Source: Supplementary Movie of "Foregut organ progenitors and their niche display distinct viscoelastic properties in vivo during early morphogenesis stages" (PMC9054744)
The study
The authors inject inert 0.5 µm fluorescent polystyrene beads into one-cell zebrafish embryos and later use a near-infrared (1064 nm) optical tweezer, built into a confocal microscope, to probe the material properties of cells deep inside the living embryo. The focus is the foregut region (liver and gut progenitors, neighbouring mesoderm and yolk), mostly at about 28-30 h post fertilization.

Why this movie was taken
It is a test of the optical trap on beads in the foregut region. The anaesthetised embryo is embedded in agarose and moved slowly by a piezo stage relative to the trapping laser. Single panel, confocal view; cyan is most likely the bead fluorescence. The yellow circle probably marks the fixed trap position and the red crosses probably mark detected bead centres, but neither is explained in the text available. Exact embryo age, frame interval and scale are not given.

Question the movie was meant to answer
As the embryo is moved past the laser, how do beads move relative to the trap position and to each other, and does the trap affect a bead's motion?

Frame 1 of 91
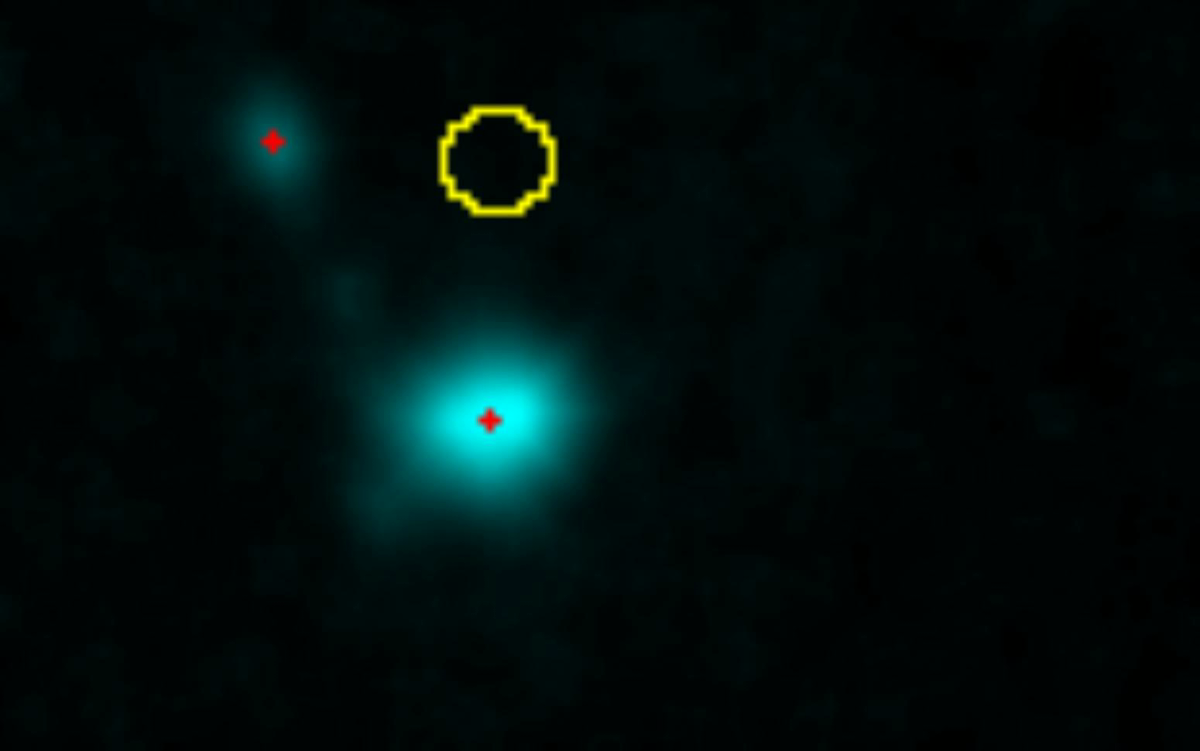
Cells of the foregut region, where liver and gut progenitors lie beside mesoderm and yolk, carry inert 0.5 µm beads that were injected at the one-cell stage and shared out among daughter cells as the embryo divided. A bead inside such a cell is generally hemmed in by cytoskeleton, organelles and crowded cytosol. In progenitor cells isolated from younger zebrafish embryos, this interior answers slow forcing mainly elastically and becomes mainly viscous only above about 5 Hz (PMC11919717); foregut cells may differ. The near-infrared trap pulls a nearby bead toward its focus, so as the stage carries the embryo past, a bead firmly held by its surroundings should travel with the tissue, whereas one in compliant cytoplasm should lag, linger at the trap or shift relative to its neighbours.

At the start, two tracked bead signals each lie about two trap widths from an apparently empty trap, in different directions, if the circle does mark it, so neither is visibly captured. The faint one is probably a single bead, perhaps slightly out of focus; the much brighter, broader one, with a dim shoulder, may be several beads clumped together, though brightness alone cannot settle this. Cell borders are unlabelled, so whether the two share a cell or compartment is unknown. Their present separation is the reference: shared drift would report stage motion, and a change in spacing would suggest trap force or local tissue movement.

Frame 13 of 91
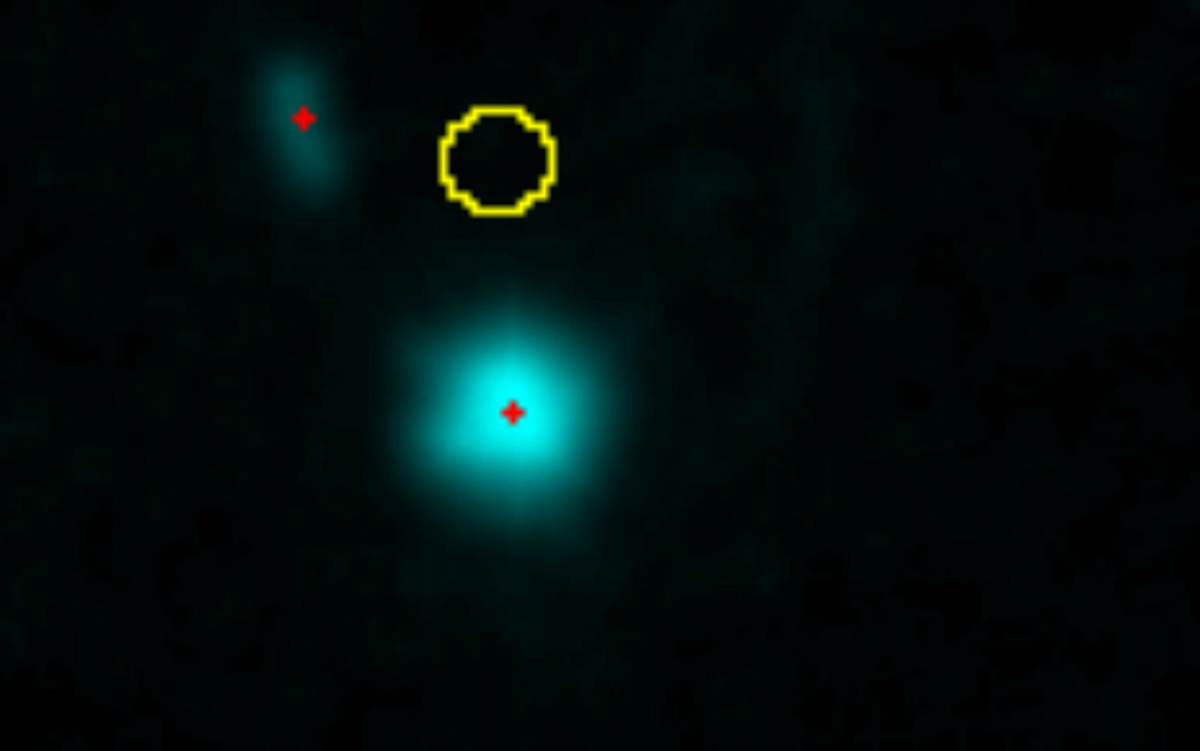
The tissue carries both bead signals together, as expected if each is held by its own surroundings. They barely move through frame 9, then by frame 11 both have stepped in the same direction by a similar amount, about a fifth of the trap's width, which fits stage or whole-tissue displacement better than a pull on one bead. Their spacing changes only within tracking jitter, and the trap remains empty. The faint signal is nearer to it, but only by sharing this drift, so no trapping effect is evident.

Around the bright signal, a dim satellite and a dim shoulder come and go: they are distinct in frames 1, 3 and 5 and faint or missing in frames 2, 4 and 6. Beads could hardly merge and separate that often, so small repeated changes in focal depth are the better reading. The faint signal also alternates between compact and elongated from the first frames on. It may be two unresolved beads, or one bead whose blurred image stretches when it moves out of focus.

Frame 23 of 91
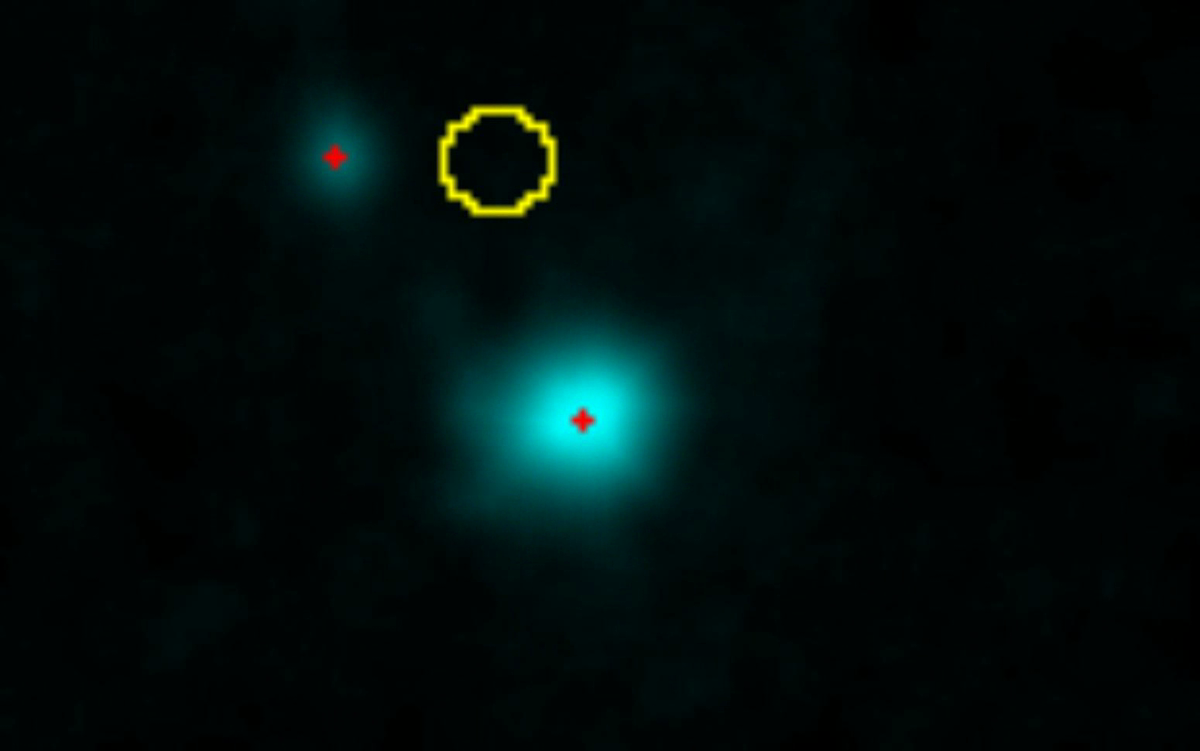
The bead-bearing tissue keeps carrying both signals past the trap, but they are not a strictly rigid pair. Between frames 13 and 16 the faint signal hardly advances while the bright, probably clumped one moves on, so their spacing along the drift axis widens by about a quarter of the trap's width. From frame 16 to 23 both advance by similar amounts and the new spacing holds, apart from jitter. The line joining them has turned by several degrees. A brief local slip or shear between their two tissue regions could explain this; steadily different compliance fits less well, because the lag does not keep growing.

Trap capture is not needed to explain this: a pull on the faint signal should speed its approach, yet it lags along that axis. It also shifts sideways until it is level with the still-empty trap. That shift could include weak attraction, but much of it probably comes from its shape, since the elongated signal becomes compact by frame 23, as if one of two beads left focus or both overlapped. Dim material again trails the bright core, which supports focal change rather than lasting clumping.

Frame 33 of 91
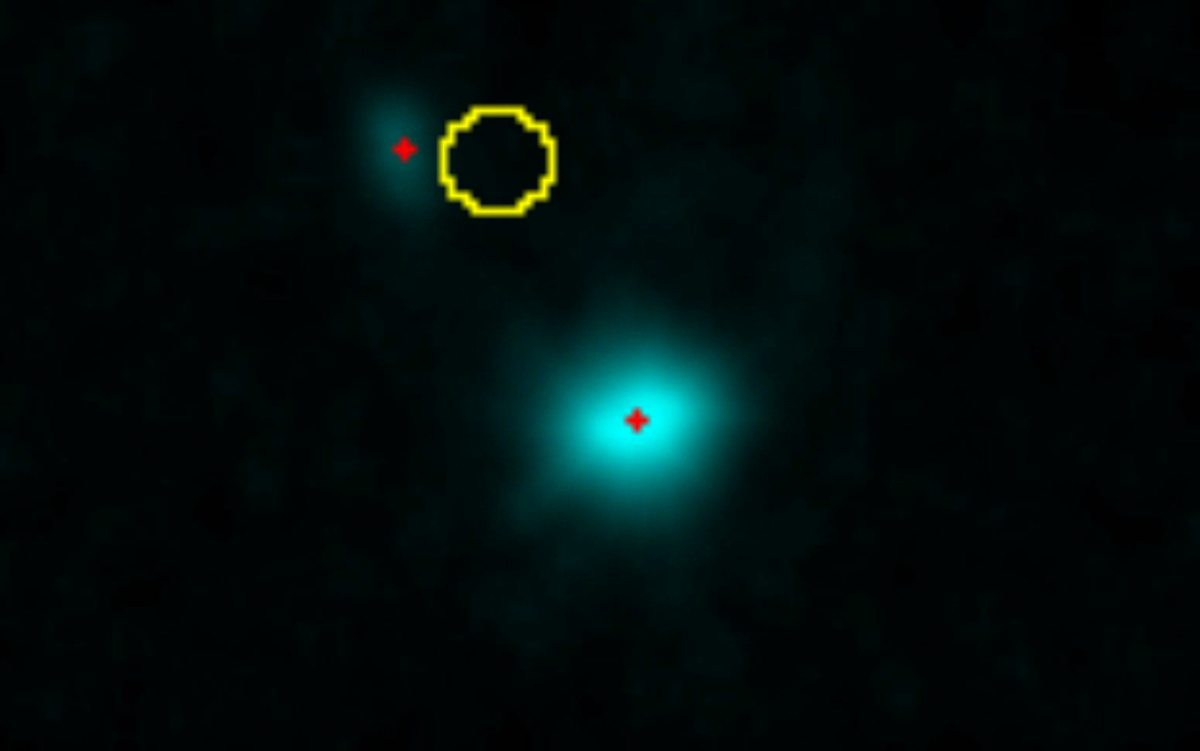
The tissue again carries both bead signals as nearly one piece, so each still seems held by its surroundings. Over the interval they advance at the same rate, and the earlier lag and turning of the pair do not continue, so that slip was a single event rather than sustained shear.

After frame 31 the faint signal gains slightly on the bright one and ends about a third of a trap width from the rim of the still-empty trap. A weak optical pull could begin this way, but the gain only restores the spacing seen at frame 23 and is close to tracking jitter, so this is not yet evidence of attraction.

The two signals also tend to change shape together: when the faint one elongates, the bright one rounds up and loses its dim flank, and both revert, every four or five frames here. Shared, repeating changes of this kind suggest that the whole tissue shifts in depth rather than beads rearranging independently. The nearby heartbeat could drive this, but without a frame interval the rhythm cannot be matched to it. The compaction I noted at frame 23 was therefore probably transient.

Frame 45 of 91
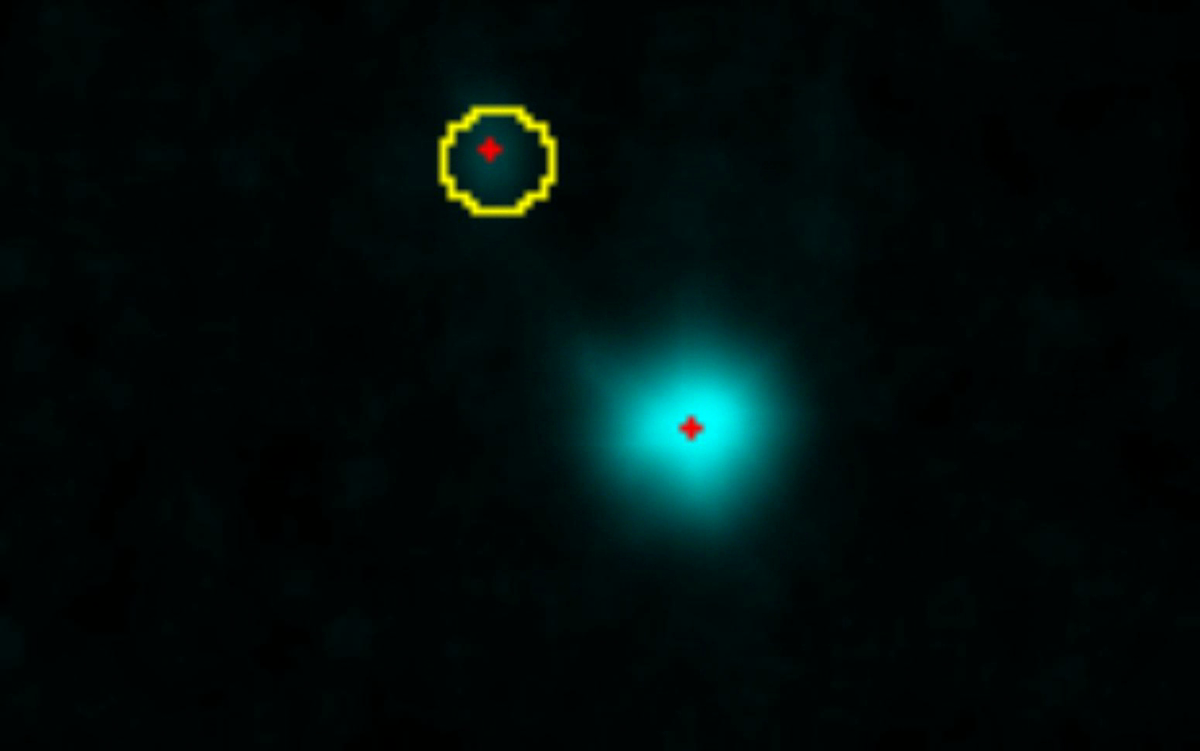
The trap now probably pulls on a bead whose surroundings have so far carried it passively. Until frame 41 both signals advance by similar amounts, so the small gain at frame 33 was jitter rather than the start of capture. As the faint signal reaches the trap edge it speeds up, covering about three times the bright clump's advance by frame 45 and ending close to the trap centre. This is the first clear departure from shared drift toward the trap, and implies cytoplasm compliant enough to yield locally while the more distant clump keeps drifting with the tissue.

The faint signal also dims as it enters while the clump stays bright, which argues against a shared focal shift alone. The laser may push the bead out of the focal plane, but bleaching or loss of one of two unresolved beads from focus could also dim it and shift its measured centre. Entry alone does not prove capture; lingering there while the clump moves on would be stronger evidence.

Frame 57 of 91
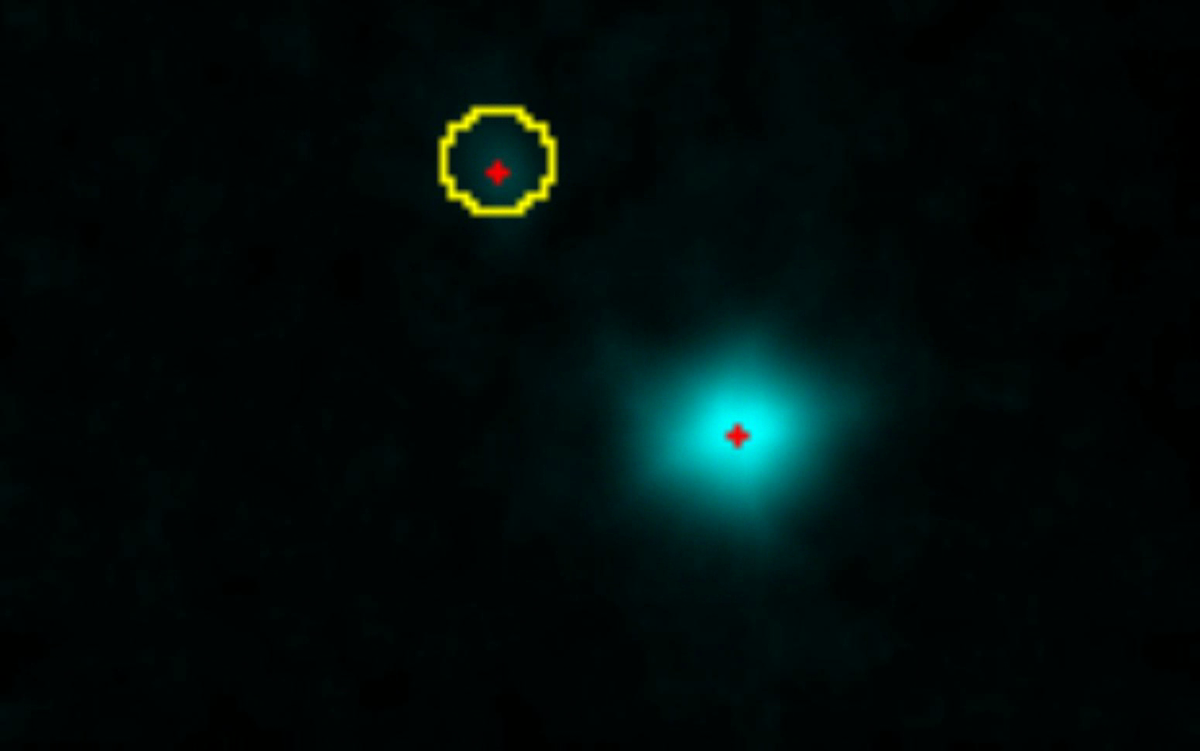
The trap now appears to hold the faint bead while its surrounding tissue is carried past, meeting the test I set at frame 45. From there to frame 57 the bright clump keeps drifting, by roughly 40% of the marked trap's width, whereas the faint signal makes almost no net advance along that axis and scatters around the trap centre. Their spacing along the drift axis therefore widens, unlike the earlier shared motion.

This widening first uses up the lead that the bead gained when it jumped in. By frame 57 the spacing is back to its value just before entry, so if the clump reports motion of the whole tissue, the bead's surroundings may now be close to unstrained. Its failure to creep in the drift direction therefore says little yet about how strongly the cytoplasm resists. Local shear remains possible, since the two signals also diverged before frame 23, but stalling exactly at the trap makes it less likely.

The clump itself drifts about a third more slowly than between frames 23 and 41. Uneven stage motion could cause this, or the held bead may restrain neighbouring tissue slightly; the movie cannot tell which. The bead stays dim, so a brief focal shift is unlikely; lasting axial displacement or bleaching fits better.

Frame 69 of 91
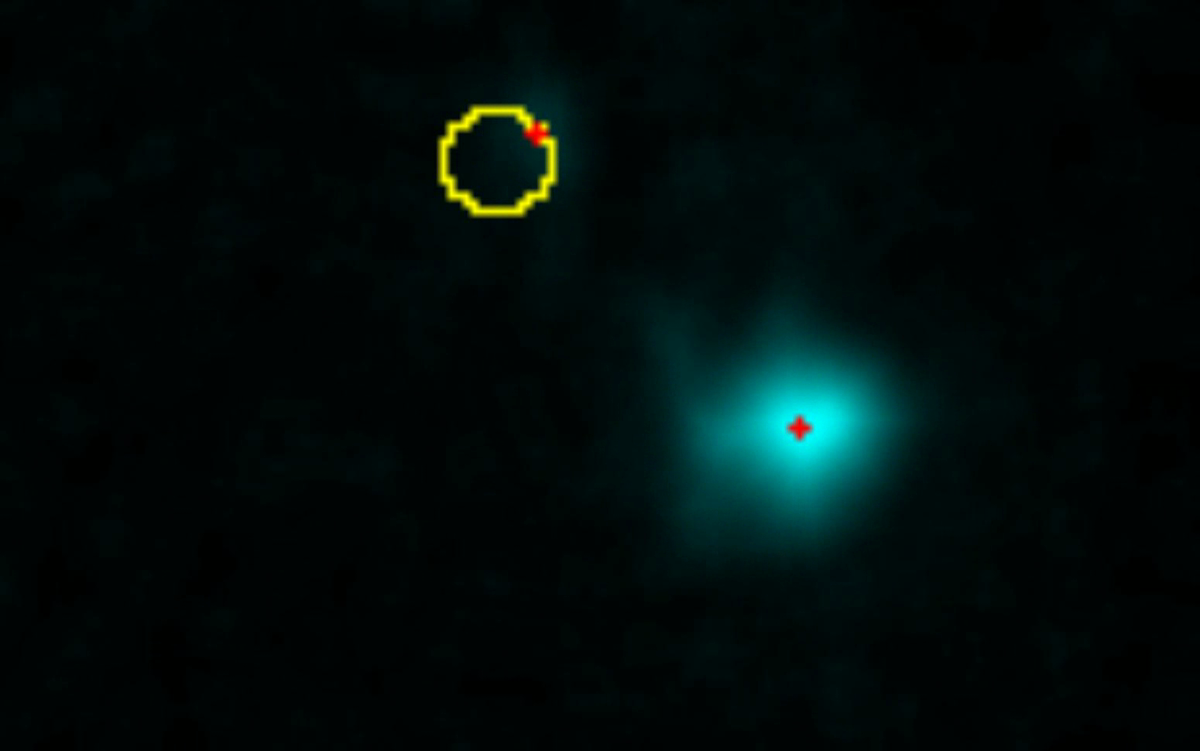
The faint bead's surroundings now probably win out over the trap, and the tissue begins to carry it away. Through frame 63 the bead stays near the trap centre while the clump drifts on, so the bead falls about a quarter of the trap's width behind its spacing before entry. Between frames 63 and 68 it moves out to the far rim in the drift direction, leaving the trap nearly dark. This fits a load from cytoplasm or cytoskeleton that grew until it exceeded the optical pull.

The bead moves about twice as far as the clump while escaping, and at frames 67 and 68 the spacing briefly returns to its value before entry, as elastic recoil of strained surroundings would produce. It does not stay there: by frame 69 the clump has stepped on, the bead has slipped slightly back, and most of the lag has reopened. The recoil reading is therefore tentative. The signal is also at its faintest so far and stretched, at frame 67 into two lobes, so a change in which part is in focus could shift its measured centre. A small sideways shift away from the clump, barely shared by it, has the same uncertainty.

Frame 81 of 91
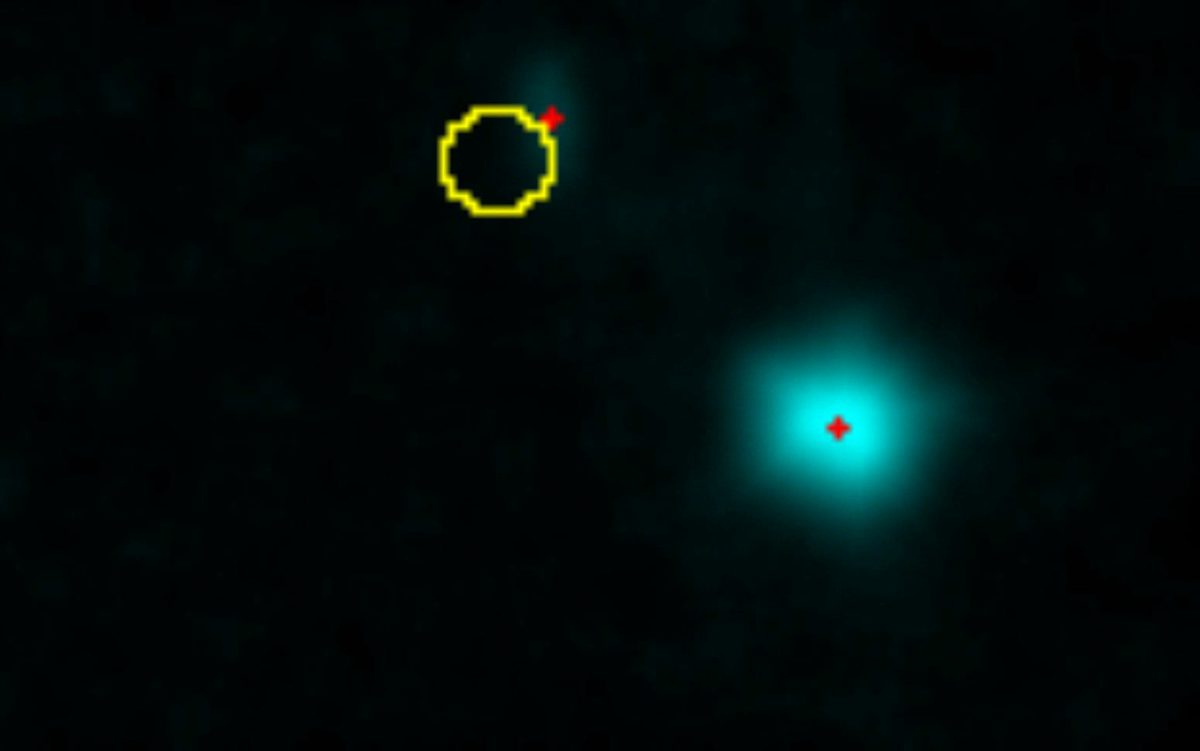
The faint bead first slips back at the trap's rim and is then carried by the tissue again, out past the rim. From frame 69 to 71 it moves backward by about a quarter of the trap's width, while the clump moves back by only a small part of that. From frame 71 to 81 it advances almost as far as the clump, with at most a slight lag, and ends just outside the rim. The net lag over this interval therefore comes mostly from the backward step, not from a prolonged stall.

A remaining optical pull could have drawn the bead back briefly, since the step brings it somewhat nearer the trap centre. It comes to rest at the side of the rim, however, and its signal brightens and changes from a broad smear to a tapered spot at the same moment, so a different part of an elongated or double signal coming into focus is an equal explanation. Slip between two tissue regions would look similar.

The spacing regained at frames 67 and 68 is lost again, which weakens my elastic-recoil idea or means that recoil was incomplete. The bead is brighter than at frame 69 but only back to about its level in the trap, so return to focus explains the recent dip and not the whole loss since entry.

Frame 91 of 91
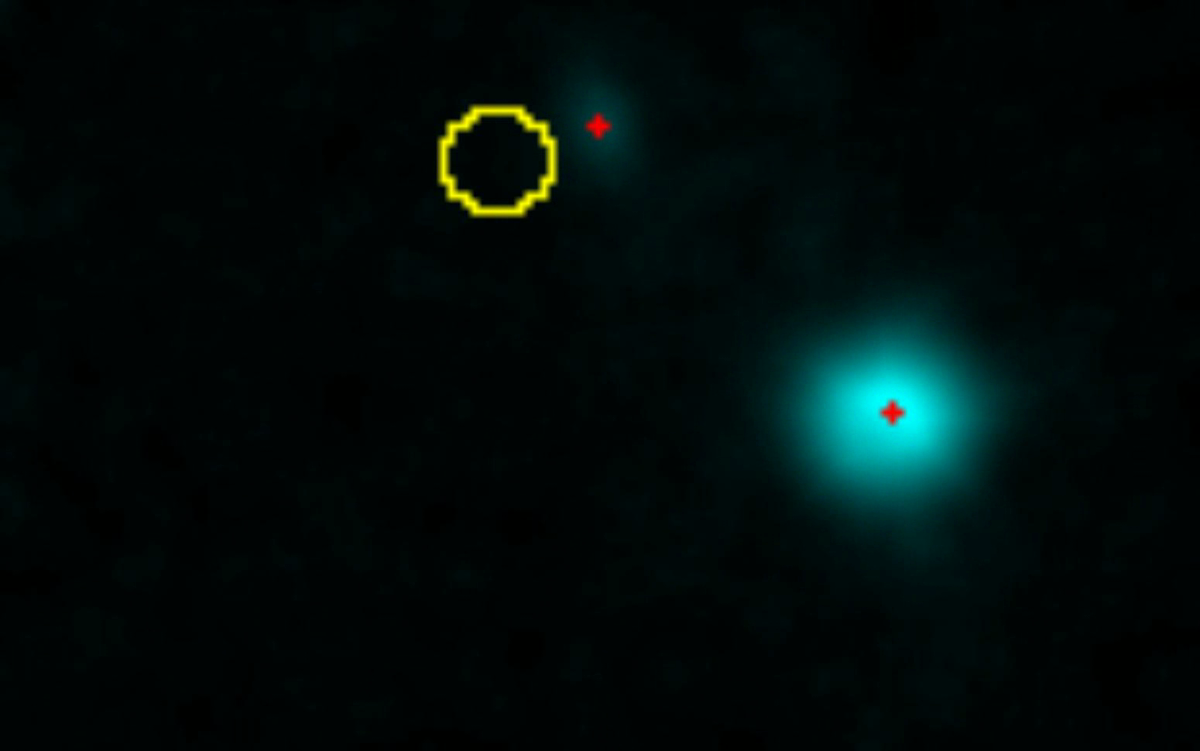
The faint bead has probably left the trap's effective reach, and its surroundings carry it with the tissue. From frame 81 to 91 it advances along the drift axis as far as the clump, within error, and their gap on that axis varies only within tracking jitter. The shared drift that resumed after frame 71 thus continues, with the bead now clearly outside the empty trap.

The bead ends nearly half a trap width farther behind the clump than before entry. Apart from the brief approach at frames 67 and 68, this lag has not closed, so there is no lasting elastic recovery within the movie. Cytoplasm that flowed past the bead or remodelled its contacts would leave such an offset; slow recovery after the movie ends remains possible. The sideways spacing of the pair changes only within jitter.

Shared drift, stalling at the trap and renewed drift together support transient trapping. A single pass without a trap-off control cannot exclude tissue shear. The bead remains about 40% dimmer than before entry and shows no recovery, while the clump has also dimmed, though much less. Complete bleaching is excluded because the bead still shows, but partial bleaching or a lasting change of depth fits.

